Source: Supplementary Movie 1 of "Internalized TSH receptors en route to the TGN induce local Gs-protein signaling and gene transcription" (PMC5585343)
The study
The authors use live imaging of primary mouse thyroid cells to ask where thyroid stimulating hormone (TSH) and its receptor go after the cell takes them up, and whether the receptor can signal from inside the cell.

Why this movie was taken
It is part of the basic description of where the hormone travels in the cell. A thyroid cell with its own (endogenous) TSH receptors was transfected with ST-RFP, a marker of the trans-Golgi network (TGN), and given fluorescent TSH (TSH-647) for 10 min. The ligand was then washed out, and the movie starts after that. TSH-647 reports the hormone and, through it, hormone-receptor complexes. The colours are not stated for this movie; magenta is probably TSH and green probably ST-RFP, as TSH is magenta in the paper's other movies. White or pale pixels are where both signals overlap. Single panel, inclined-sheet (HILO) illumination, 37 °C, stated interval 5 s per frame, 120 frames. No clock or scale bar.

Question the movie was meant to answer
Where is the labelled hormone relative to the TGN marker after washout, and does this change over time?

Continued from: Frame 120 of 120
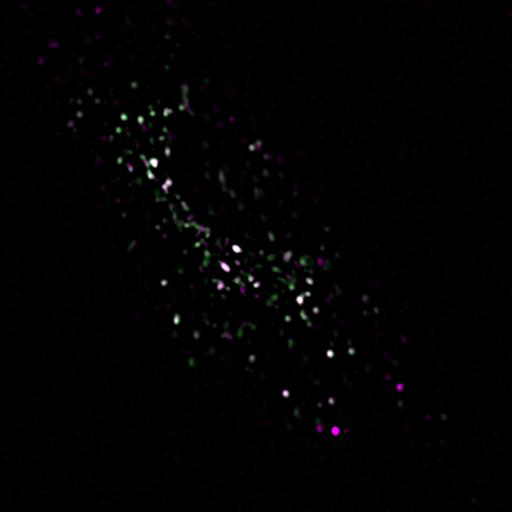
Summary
TSH binds a Gs-coupled receptor that raises cAMP, and the cell internalises hormone and receptor together. Earlier work in mouse thyroid cells found them in a pre-Golgi compartment close to Gαs and adenylyl cyclase (PMC2718703). This movie follows a cohort of TSH-647 after washout, assuming the paper's usual channel assignment. At the start, TSH lies in many separate puncta, probably mostly endosomes, and about a third carry ST-RFP. Carriers pause, jump within 5 s and touch steadier TGN-marked membranes, often leaving again. From about 1.5 min some contacts last tens of seconds, and by 3-5 min a few double-labelled spots move as units. Around 4.5 min a double-labelled piece leaves the main cluster and joins a spot below it, while a central body condenses and about doubles in both signals; a second condenses near 6 min and later loosens.

Individual contacts are reversible, but the population shifts from the first minute onward. By 10 min, over four-fifths of TSH puncta carry ST-RFP and TSH-only puncta have fallen from about 120 to 14. Fusion and signalling are not proven.

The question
The movie answers it, within the limits of overlap in one cell. After washout most TSH is outside the TGN marker. The share of puncta carrying ST-RFP is about 35% at frame 1, 49% at frame 22, 65% at frame 48, 79% at frame 88 and 84% at frame 120. Chance alignment gives only 4-9%. The rise comes first around the main cluster and centre and lags farther out. ST-RFP stays nearly steady after the first few frames, so loss of Golgi focus or a growing marker area does not explain it. TSH signal on ST-RFP rises by about 60% in the first 5 min, which bleaching or constant bleed-through cannot produce. It then levels off, so the later increase in share comes mainly from disappearing free TSH, by recycling, degradation, bleaching or leaving focus. Superimposed movement (frames 34-41, 48-55 and 88-96) supports physical linkage. Close stacking below the resolution limit could still mimic entry, no single-label control is shown, and one cell cannot show how general this is.

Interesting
1. Two bright ST-RFP spots near the lower end, followed throughout, gain about 1.6- and 2-fold in TSH signal from 20 s to 10 min while their ST-RFP changes little. A dimmer neighbour carries both from the start. Endosomes may exchange material with TGN-derived carriers away from the main Golgi. Confidence is moderate to high for the gain, moderate for the cause. Test with endosomal and second TGN markers, single-label controls and retromer knockdown.

2. Total TSH signal falls by about 40%, almost all of it from puncta without ST-RFP, yet a few bright TSH-only carriers persist at the lower end. Uniform bleaching alone fits poorly, because TSH on the TGN marker rises meanwhile. Endosomes may cluster or recycle, leaving a population that does not join the TGN; focus loss is possible. Confidence is low to moderate. Test with volumetric tracking and Rab5, Rab7 and Rab11 markers.

3. TSH and ST-RFP repeatedly line up between the main cluster and the centre (frames 40-48, 88 and 120). The cell may reuse a microtubule route, as in dynein-linked, retromer-dependent endosome-to-TGN transport (PMC2714578), or remodel tubular Golgi membrane there. I am fairly sure of the recurrence, but not of its cause. Test with a microtubule label, acute nocodazole and faster super-resolution imaging.

